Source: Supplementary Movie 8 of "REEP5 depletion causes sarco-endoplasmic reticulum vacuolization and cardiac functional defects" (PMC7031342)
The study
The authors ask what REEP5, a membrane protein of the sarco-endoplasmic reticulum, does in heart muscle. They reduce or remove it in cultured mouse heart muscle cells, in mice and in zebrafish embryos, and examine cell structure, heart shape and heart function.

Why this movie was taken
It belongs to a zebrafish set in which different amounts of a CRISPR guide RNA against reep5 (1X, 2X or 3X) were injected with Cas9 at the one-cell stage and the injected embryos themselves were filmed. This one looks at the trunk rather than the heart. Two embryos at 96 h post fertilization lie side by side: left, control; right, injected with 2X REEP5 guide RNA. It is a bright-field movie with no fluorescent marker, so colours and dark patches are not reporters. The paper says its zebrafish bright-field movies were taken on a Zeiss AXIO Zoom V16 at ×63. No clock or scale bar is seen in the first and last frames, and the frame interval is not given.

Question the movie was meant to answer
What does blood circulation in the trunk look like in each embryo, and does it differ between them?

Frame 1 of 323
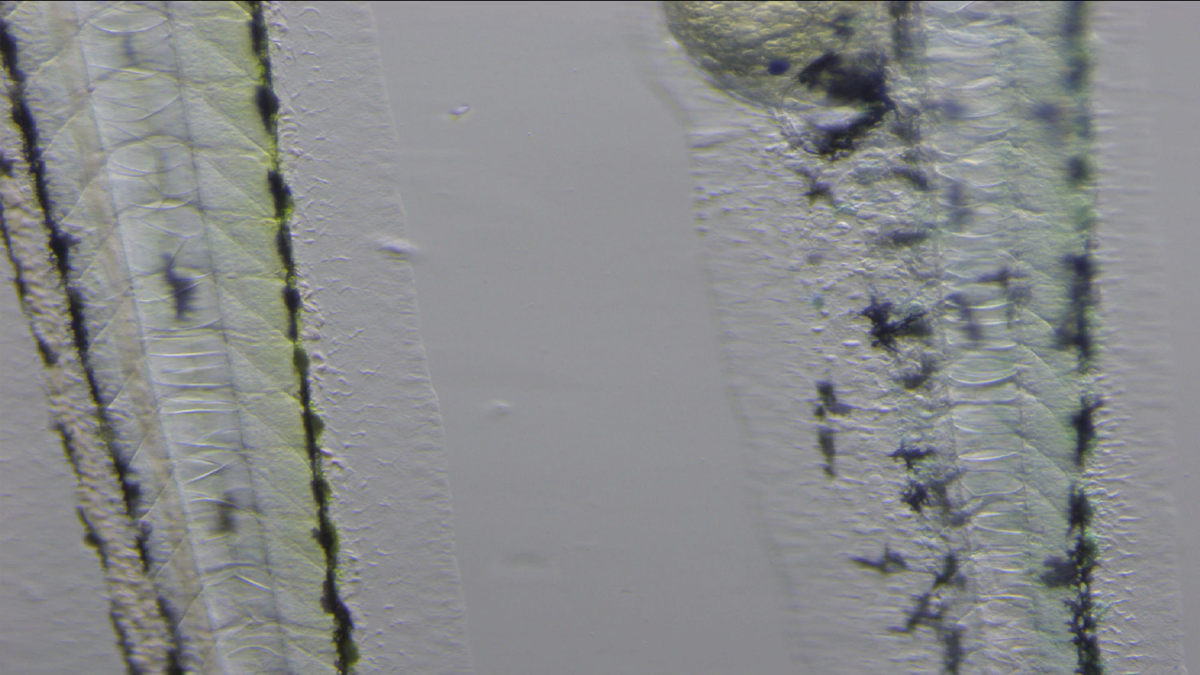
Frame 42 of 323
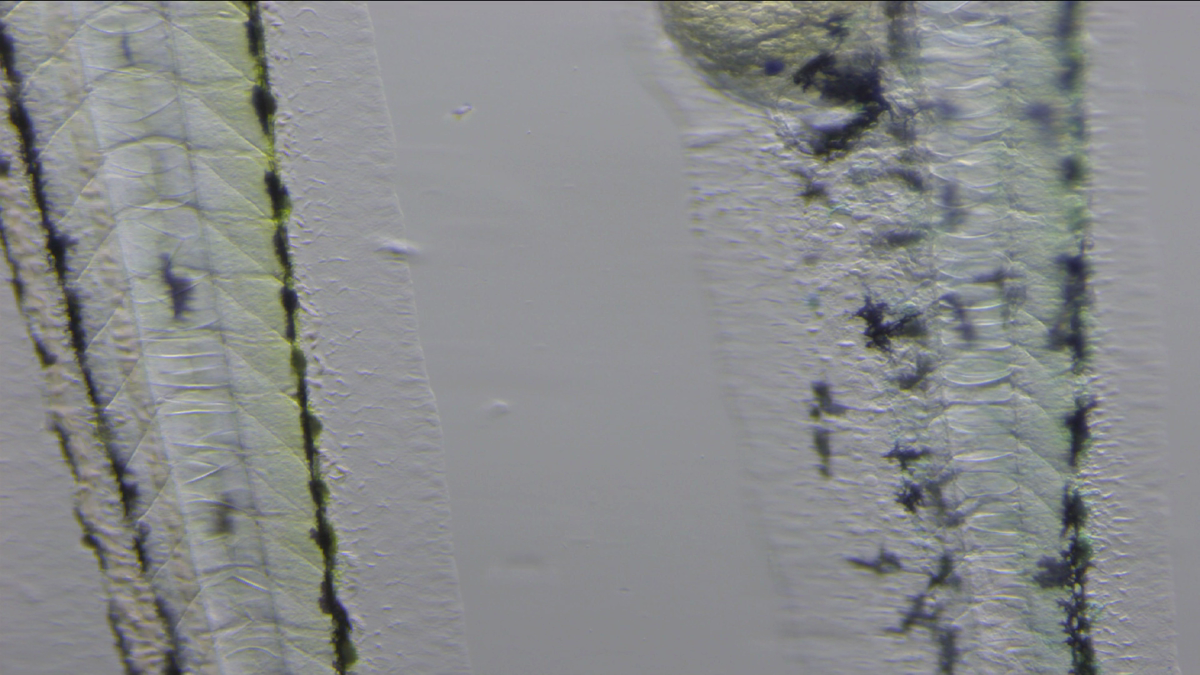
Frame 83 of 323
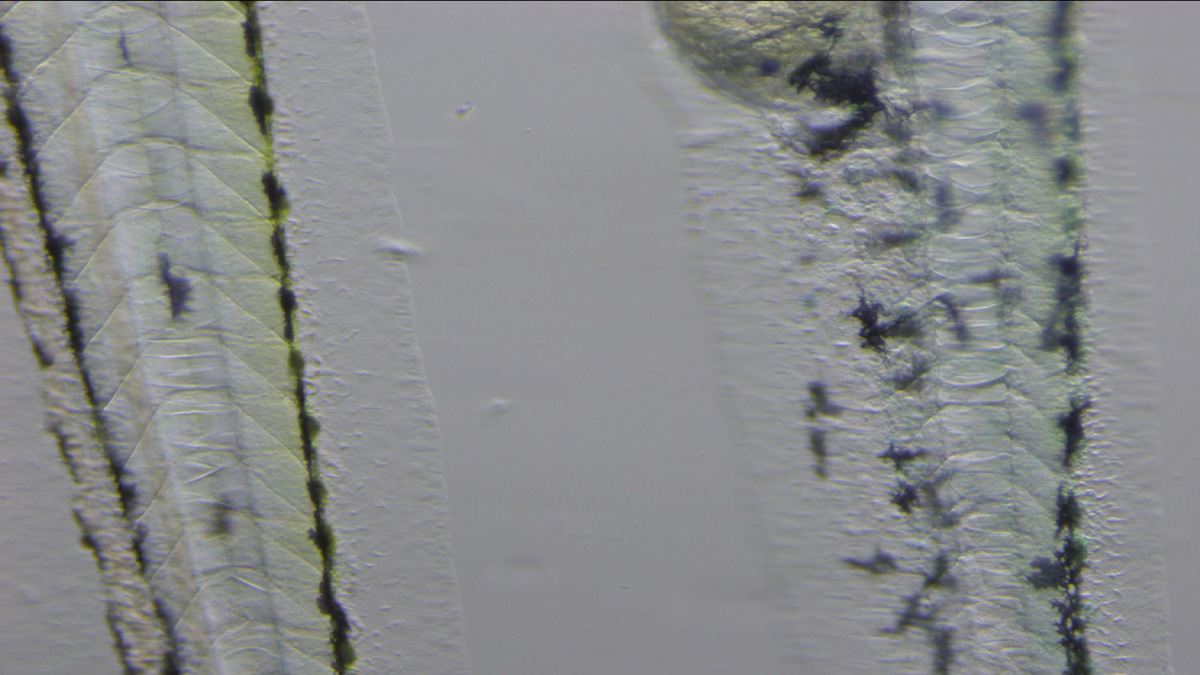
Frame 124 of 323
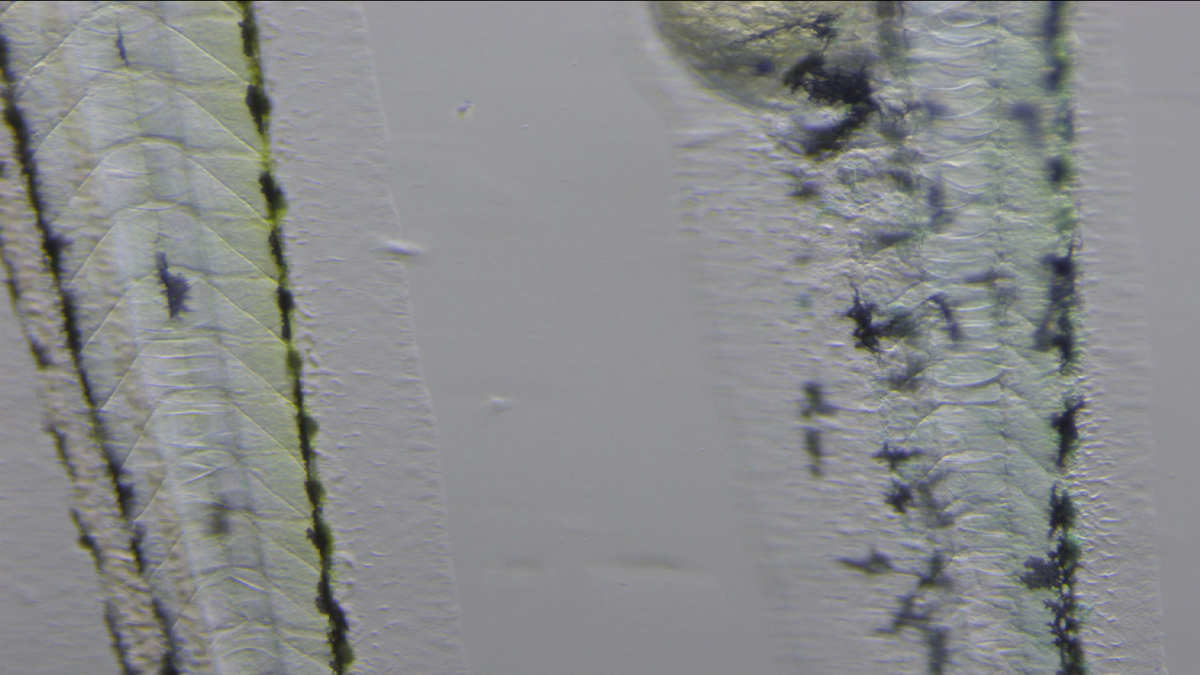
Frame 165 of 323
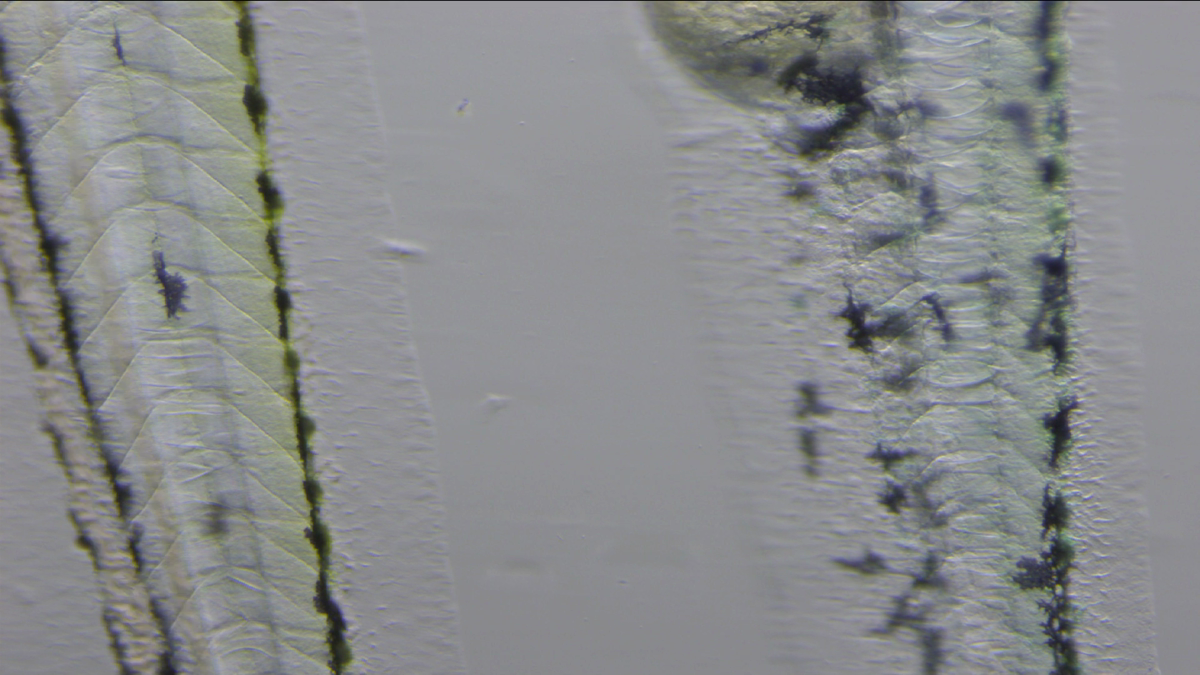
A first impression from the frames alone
Circulation is nearly free of cells but not arrested: aorta and vein are open and carry single blood cells. Seen in the movie at full frame rate (notes 1, 5, 6, 7, 8): three cells run tailward and two return headward, while no filled blood column appears in any contact-sheet frame. The authors describe complete arrest. Cells crossing the trunk need an open lumen and a pressure difference, so the severe defect is the supply of red cells. Inference: cells are pooled near the heart or yolk, were lost, or never formed in number. A weak pump alone would more easily leave a filled, slow or stationary column. Loss of REEP5 outside heart muscle, injection toxicity and off-target editing remain possible.

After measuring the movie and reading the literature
Trunk called arrested still carries rare cells
In the one zebrafish larva filmed as having completely arrested trunk circulation, five lone cell-like objects cross the field in 323 frames, three tailward and two headward along vessel-like paths that otherwise look empty, so some flow persists; why so few cells circulate is untested.

What cannot be tested comes first. These files hold one 2X trunk, no vessel or blood-cell marker and no total cell count, so the cause of the empty circulation, and any specific role of reep5 in it, is untested.

What is seen is that the trunk labelled completely arrested is not. After correcting the larva's slow drift and subtracting the local background, movement collapses onto two dotted lines: one beneath the notochord, where the aorta belongs, and one more ventral. Kymographs contain five tracks in 323 frames: three tailward at about 30 px per frame and two headward at mean speeds of about 5 and 9. Three of the five beat a shuffled-frame null. One of the close tailward pair was not scored separately. The slow first headward track did not beat the null; it rests on deep dips in 35 of 49 frames. Planted aortic tracks were recovered 8, 11 and 12 times of 12 with rising contrast.

The control beside it carries dense flow; moving dark objects occupy about 32% of its aortic path per frame, against 0.05% in the injected larva. Normal blood is not simply parked along these paths: control aorta gives a red-over-blue stripe, and the injected paths are flat in three of three time windows. The 1X larva in Movie 7 has dense flow.

So the observation holds for this larva. Its explanation is only partly supported. That a scarcity of cells in the trunk, rather than a blocked lumen, is what shows is consistent with the pixels. That a weak pump would leave a filled column is not demonstrated. The paper's one whole 2X larva has a rust-coloured patch between pericardium and yolk and a pale trunk, and its 2X area trace shows a beating atrium with a nearly flat ventricle. I therefore favour blood held upstream of a failing heart, at about even odds. Against it, colour maps of the 2X heart movie show no clear pool, and none of three tracks pulsed significantly. Loss of red cells, toxicity and off-target damage remain open. The objects are grey, so they are not proven to be red cells.

The text says only that trunk circulation is impaired, and Fig. 7 does not measure it; the supplementary figures were not available. The nearest paper I opened describes linear, slow, oedematous hearts with few or no circulating erythrocytes after beta-lapachone, with red cells and endocardium dying. I found none linking REEP5 to red cells. What remains new is a correction to one movie label, in one injected larva.

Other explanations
1. Too few red cells made or surviving (toxicity, death, haemorrhage, failed erythropoiesis), ~35% as main cause, may coexist with pooling. For: empty-looking trunk, no clear pool in the heart movie, general dysmorphology. Against: the rust patch suggests haemoglobin-bearing cells in one 2X larva.
2. Normal red cells held still in the trunk and out of focus, ~5%. Against: flat R/B in 3 of 3 time windows through a focal change, with control positive by the same test. Blood lying outside the two drawn paths was only checked in the colour map at the start.
3. Objects outside vessels, ~3%. Against: same lines reused, consistent opposite directions, steady aortic speed. No vessel marker exists.
4. The objects are not red cells (leukocytes, round cells), ~15%; independent of the above, flow still stands.
5. First reader's argument that a weak pump would leave a filled column: not tested here and not needed. A similar linear, slow, oedematous heart with few or no circulating red cells is in print, but with dying red cells and endocardium, so it does not isolate the pump and also fits rival 1.
reep5 loss cannot be separated from off-target or injection effects; stable reep5 mutants are described as normal (Movie 9 description).

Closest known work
Nearest: PMC3197495 (opened, passages). Beta-lapachone embryos have linear hearts, bradycardia/arrhythmia, pericardial oedema and 'circulation with a few or no erythrocytes', attributed to erythrocyte and endocardial death. Same: almost the whole phenotype. Differs: a drug; red cells stained; no reep5. What is left as new: only that the 2X reep5 larva labelled arrested shows five crossings and no blood column.
PMC7031342 (source, opened): same larva, called arrested.
PMC7278519 (opened): authors' commentary; no cell-poor flow in passages returned.
PMC3825550 (opened): partial tnnt2a knockdown; no cell-poor flow in passages returned.
PMC8060465 and PMC10690055 (abstracts only): genetic loss of flow or erythroid cells; reduced erythrocyte number after PDGF loss. Searches on REEP5 with red cells found none.

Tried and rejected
Control cell speed by kymograph correlation failed (median correlation 0.24-0.26), so injected and control speeds cannot be compared. Frame rate: control aorta has a 3.04-frame period; if that were the ~126 bpm heartbeat the movie would run at ~6 frames/s, but aliasing is possible and it is not relied on. Cardiac pulsation of single objects: not significant in 3 of 3. Blood pool in heart movies by red/green map: no clear pool, counts against pooling. Object colour as proof of erythrocytes: inconclusive. Line filter on V1: did not beat the null.

